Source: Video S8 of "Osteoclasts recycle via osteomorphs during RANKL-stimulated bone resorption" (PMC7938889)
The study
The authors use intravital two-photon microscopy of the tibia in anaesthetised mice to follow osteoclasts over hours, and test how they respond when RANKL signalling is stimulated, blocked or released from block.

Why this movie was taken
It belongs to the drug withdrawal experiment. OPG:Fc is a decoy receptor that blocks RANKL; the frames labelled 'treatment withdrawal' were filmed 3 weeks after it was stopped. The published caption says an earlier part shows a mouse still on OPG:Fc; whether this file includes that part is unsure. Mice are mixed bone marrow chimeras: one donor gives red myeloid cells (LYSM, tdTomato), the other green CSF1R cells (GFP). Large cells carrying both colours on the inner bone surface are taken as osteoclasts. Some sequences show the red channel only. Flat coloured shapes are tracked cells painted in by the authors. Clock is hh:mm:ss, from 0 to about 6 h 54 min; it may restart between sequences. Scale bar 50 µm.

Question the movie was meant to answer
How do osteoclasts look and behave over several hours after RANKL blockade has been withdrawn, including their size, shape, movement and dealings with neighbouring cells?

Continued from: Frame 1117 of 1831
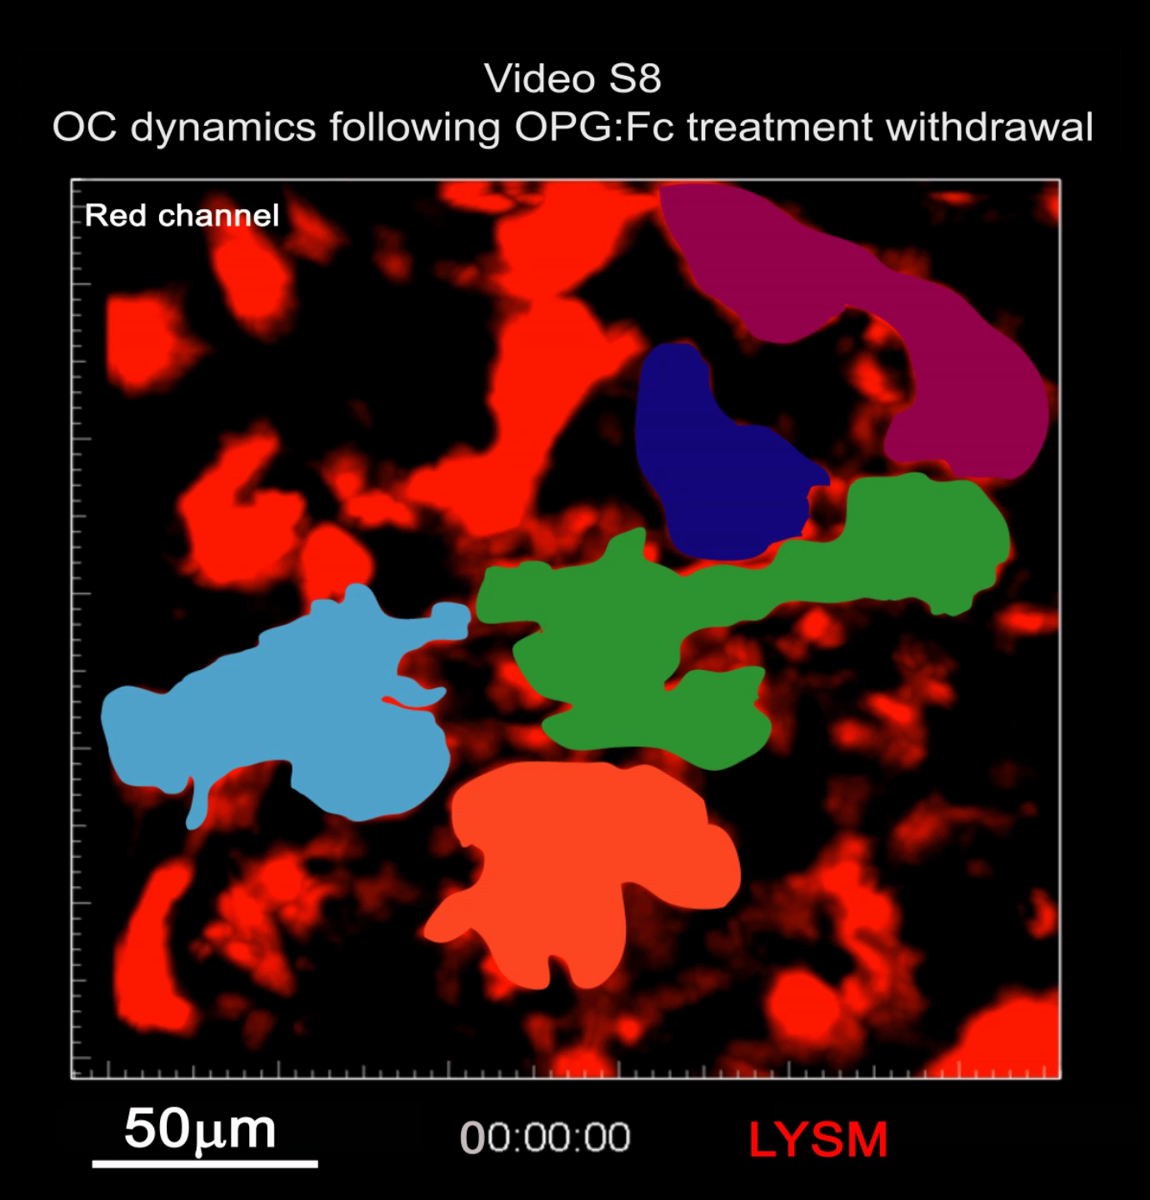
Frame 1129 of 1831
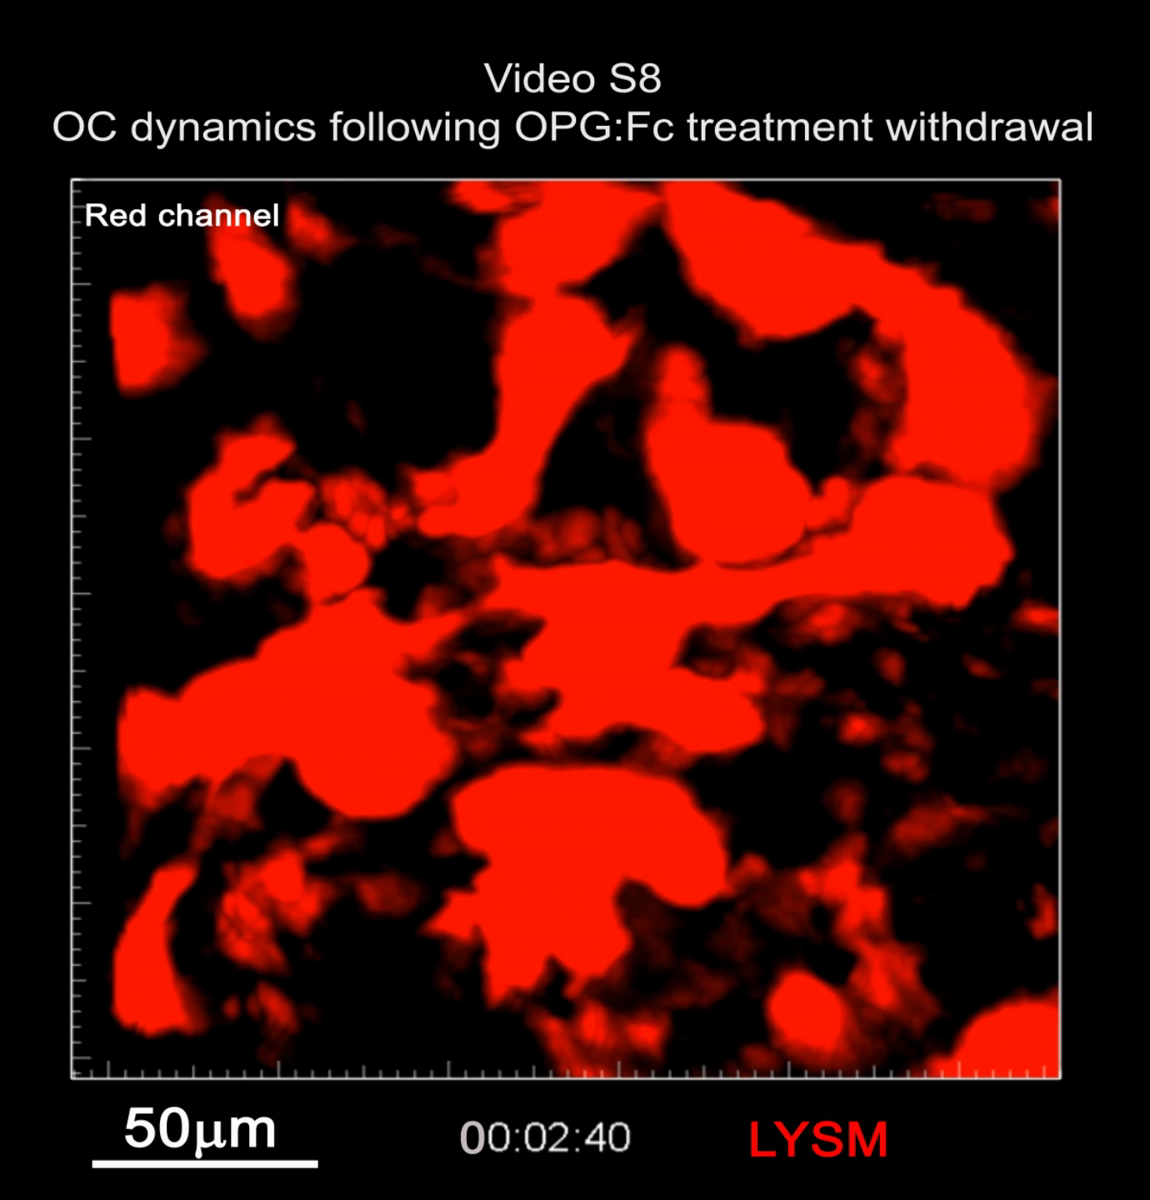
The upper osteoclast and the bridge of the central one are coming into close contact by 2 min 40 s. The cleft between them is now a hairline and seems to disappear at one point, while a small bead of tdTomato sits between the upper cell and the bridge's far body. Probably adhesion and membrane ruffling bring the surfaces together first, with fusion needing further minutes. In the first showing these two cells already looked broadly joined at 2 minutes, so the two clocks do not agree and the minute of fusion cannot be read from either. Saturated tdTomato cannot show whether a pore has already opened.

The upper osteoclast also rounds its main body and narrows its top into a small knob, perhaps by cortical contraction. The left-hand osteoclast keeps its upper projection toward the central cell while a smaller finger below it fades. The painted outlines are gone here and were smoothed by hand, so the smallest shape differences are uncertain. The bridge itself remains about 8 µm thick at its narrowest, so its later fission is not yet foreshadowed.

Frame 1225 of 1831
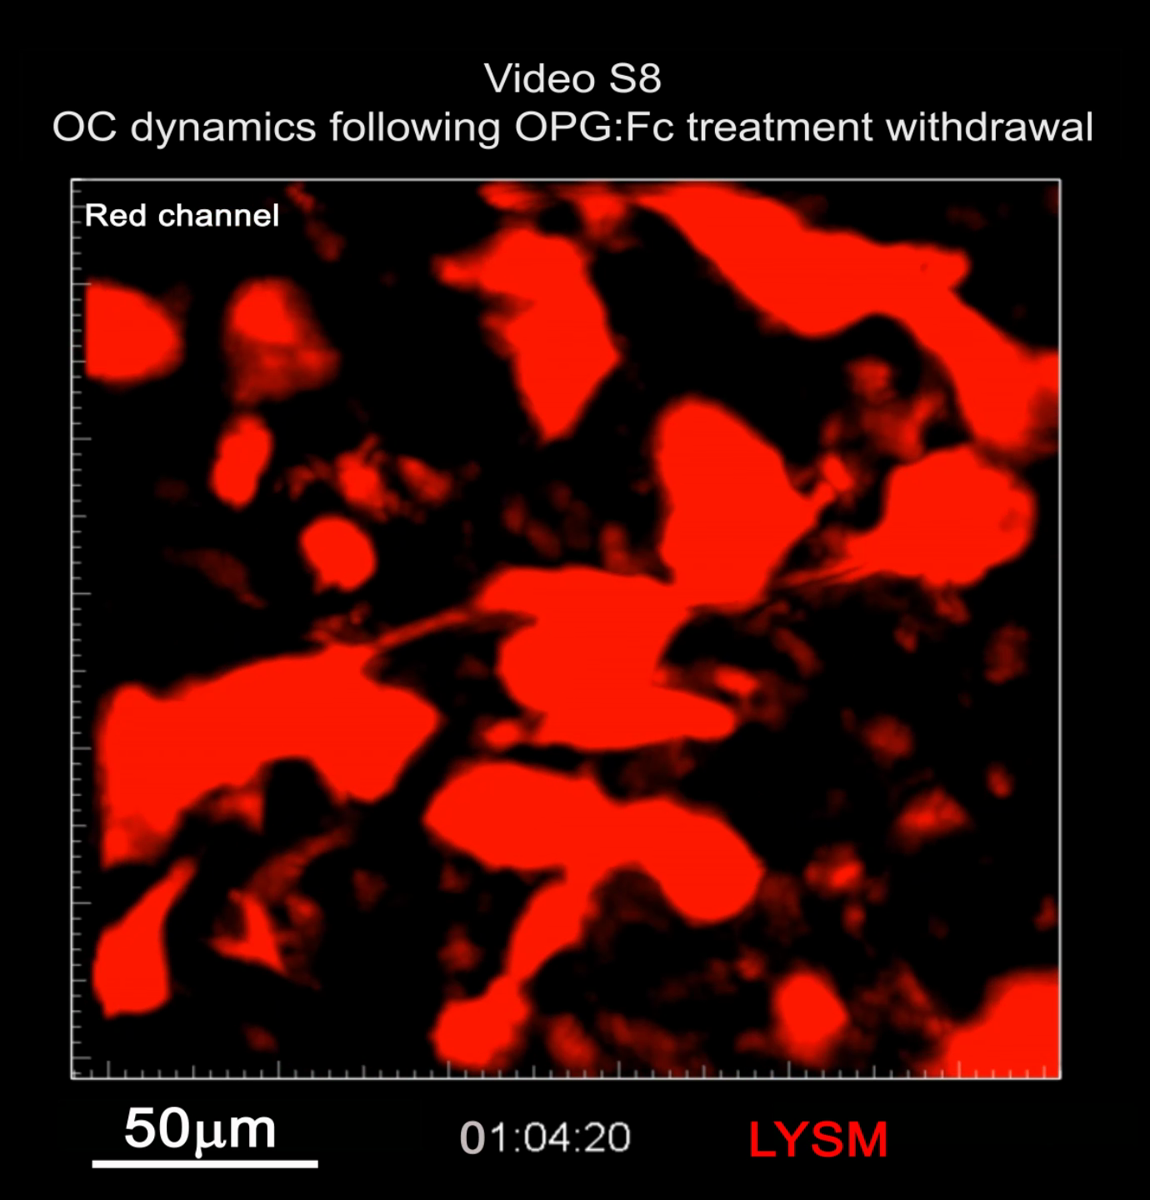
The osteoclasts trade one link for another over this hour. The upper osteoclast's contact with the bridge widens to about 7 µm by 13 minutes and persists, with a faint seam still visible at times until 41. Meanwhile the bridge to the distant body thins from about 8 µm to 3 or 4 µm by 34 minutes, frays into strands under 2 µm wide from 49, and parts at about 1:04. The new join therefore forms before the old link fails. The two showings keep different clocks: one identical image is stamped 23:40 in the first and 41:20 here, so the fusion and fission first labelled at 10 and 22 minutes fall about 17 minutes later on this clock.

The left-hand osteoclast draws up its rounded underside and becomes arched, while a thin tdTomato strand, clear by 0:57, runs from it to the central osteoclast. This could be a tether or exploratory contact; fusion is not shown.

Nearby, a curved cell separates from a round one by 23 minutes, briefly merges in outline with a speckled cluster, then compacts. This might be a small fission, or motile myeloid cells touching and parting. The cluster's later dimming could reflect dispersal or movement out of the imaged depth.

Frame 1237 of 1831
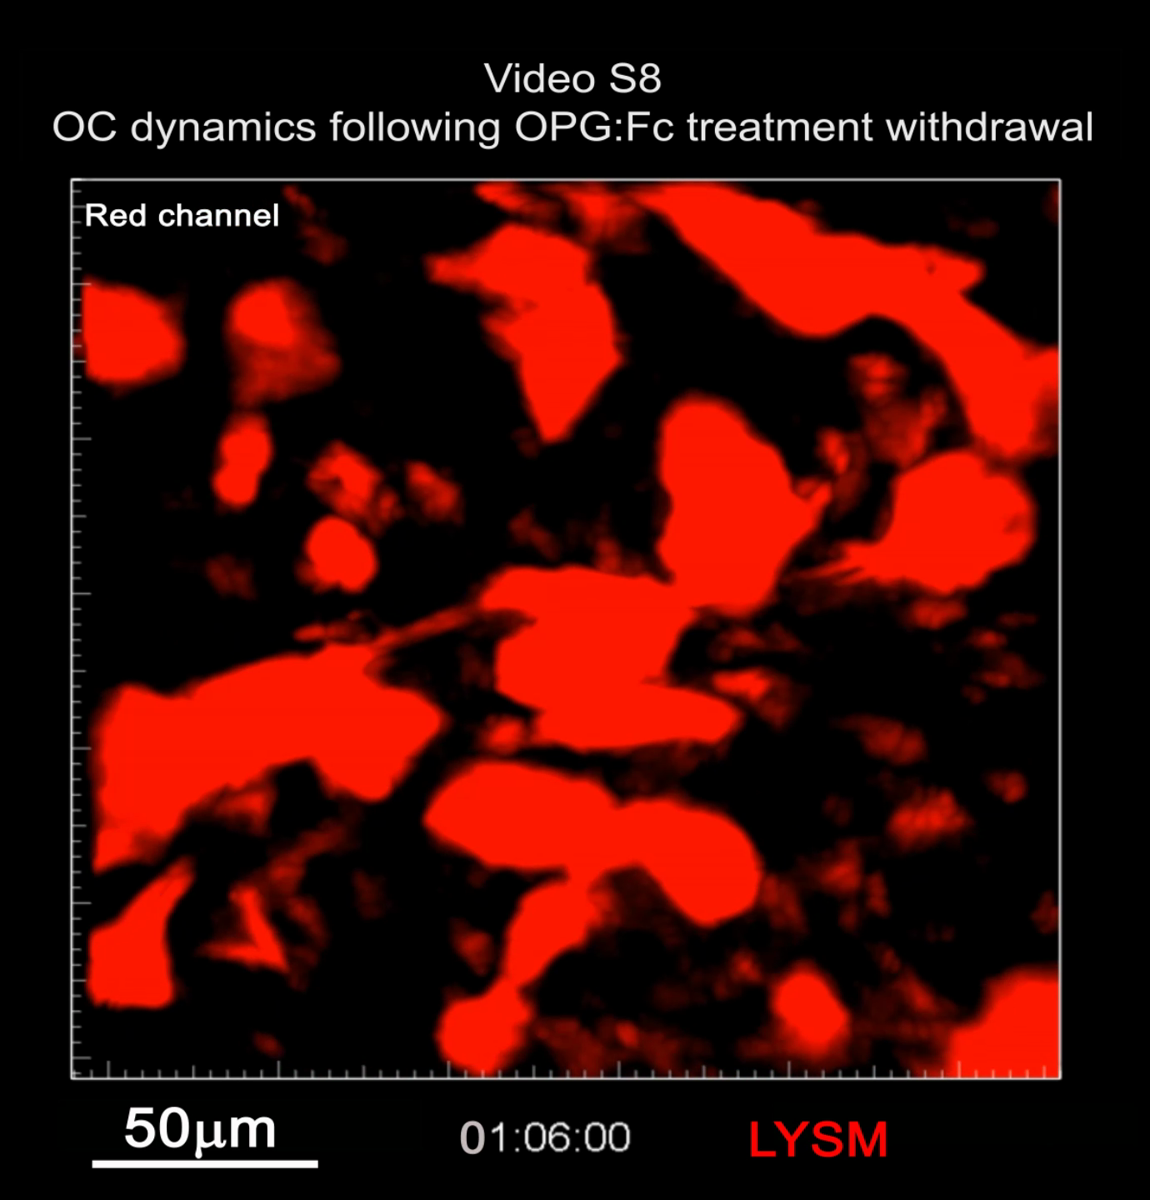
The osteoclasts barely change shape over these 100 seconds, but the authors' map at 1:05 gives an interim tally. Five starting cells have become six, as expected from one fusion (central with upper osteoclast) and two fissions (the distant body from the central cell, and the arm from the lobed cell). The authors count the arm's two beads as one dumbbell-shaped cell, cut off at the root where they marked fission. There, saturated tdTomato still joins arm and lobed cell, so this split is not visibly complete. The dumbbell is the later spindle, which explains its "Recycling 2" label.

The distant body's frayed tail still reaches toward the central cell, probably as retraction fibres left adhering after separation. The map gives the left-hand osteoclast the thin strand pointing at the central cell, making it a protrusion rather than a join, perhaps scouting the route to their later fusion.

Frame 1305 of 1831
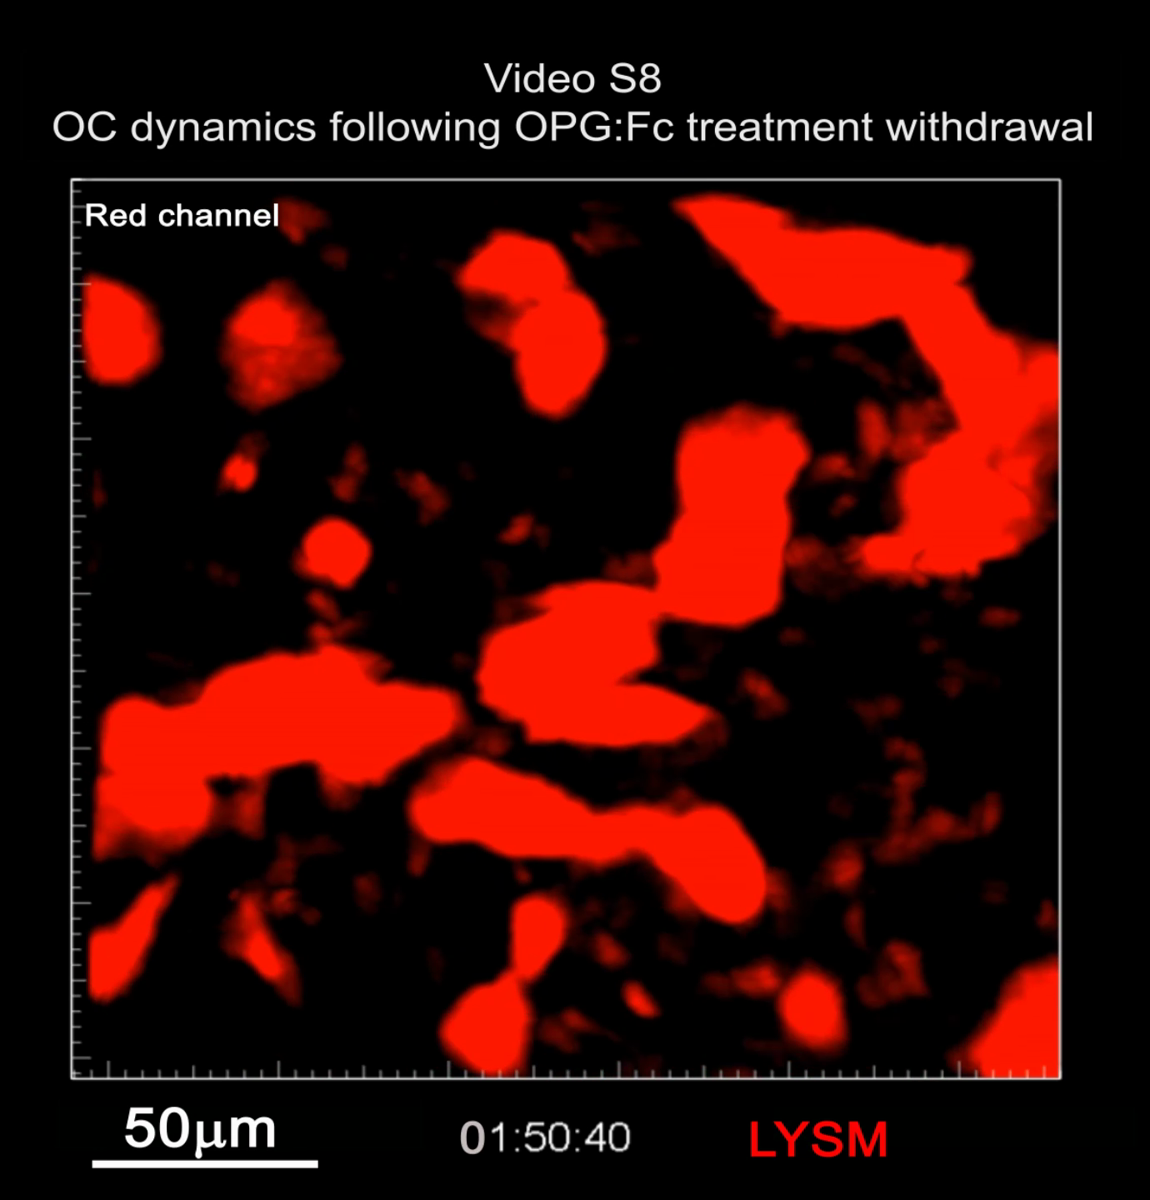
The osteoclasts finish one split and re-use an earlier one. The dumbbell-shaped arm, still attached to the lobed cell at 1:06, appears detached by about 1:14, apart from faint threads. Its upper body then shrinks while the lower stays full, perhaps as cytoplasm drains through the slim waist, and the lobed cell's underside smooths as the stump withdraws.

The distant body released from the central cell meets the long upper osteoclast between about 1:12 and 1:22 and shares a broad neck by 1:50. Its tail retracts to a ragged edge over the same period, probably as old adhesions let go.

The central cell's union with the upper osteoclast pinches from about 8 µm at 1:14 to 5 µm at 1:45 and looks slimmer still by 1:50. The left-hand osteoclast's thin strand fades by about 1:30, yet its blunt front closes to within a few micrometres of the central cell. The strand points elsewhere, which weakens my scouting idea.

An unmarked osteoclast above also becomes two-lobed, perhaps an early fission.

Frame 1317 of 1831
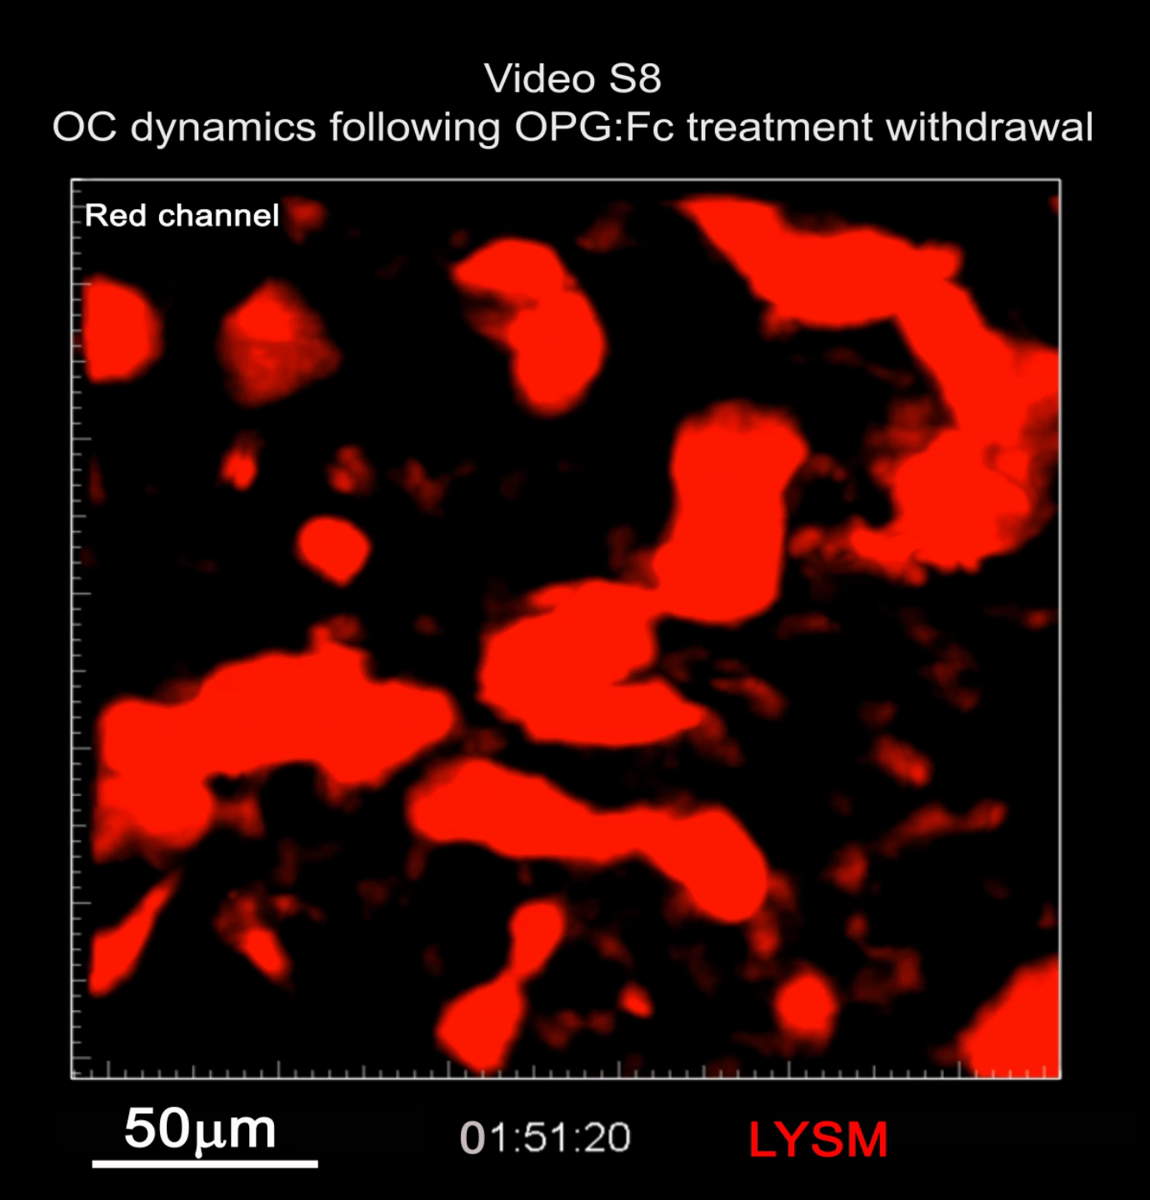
The osteoclasts barely change over these 40 seconds, but the authors' map at 1:51 counts five cells where it had six at 1:05. The body released from the central cell now belongs to the long upper osteoclast, as expected from "Recycling 1". That returns the count to its starting value after two fusions and two fissions, so a steady number can hide extensive exchange of cell contents, and perhaps nuclei.

The map keeps the central and upper osteoclasts as one cell despite their slim neck. It also keeps the dumbbell separate from the lobed cell, and a clear gap now supports that fission. The left-hand osteoclast still stops a few micrometres short of the central cell.

The recycled union is less uniform than its painted outline: dim patches remain near the join, perhaps from uneven thickness or incomplete merging. The unmarked two-lobed osteoclast has not separated further, so its fission remains doubtful.

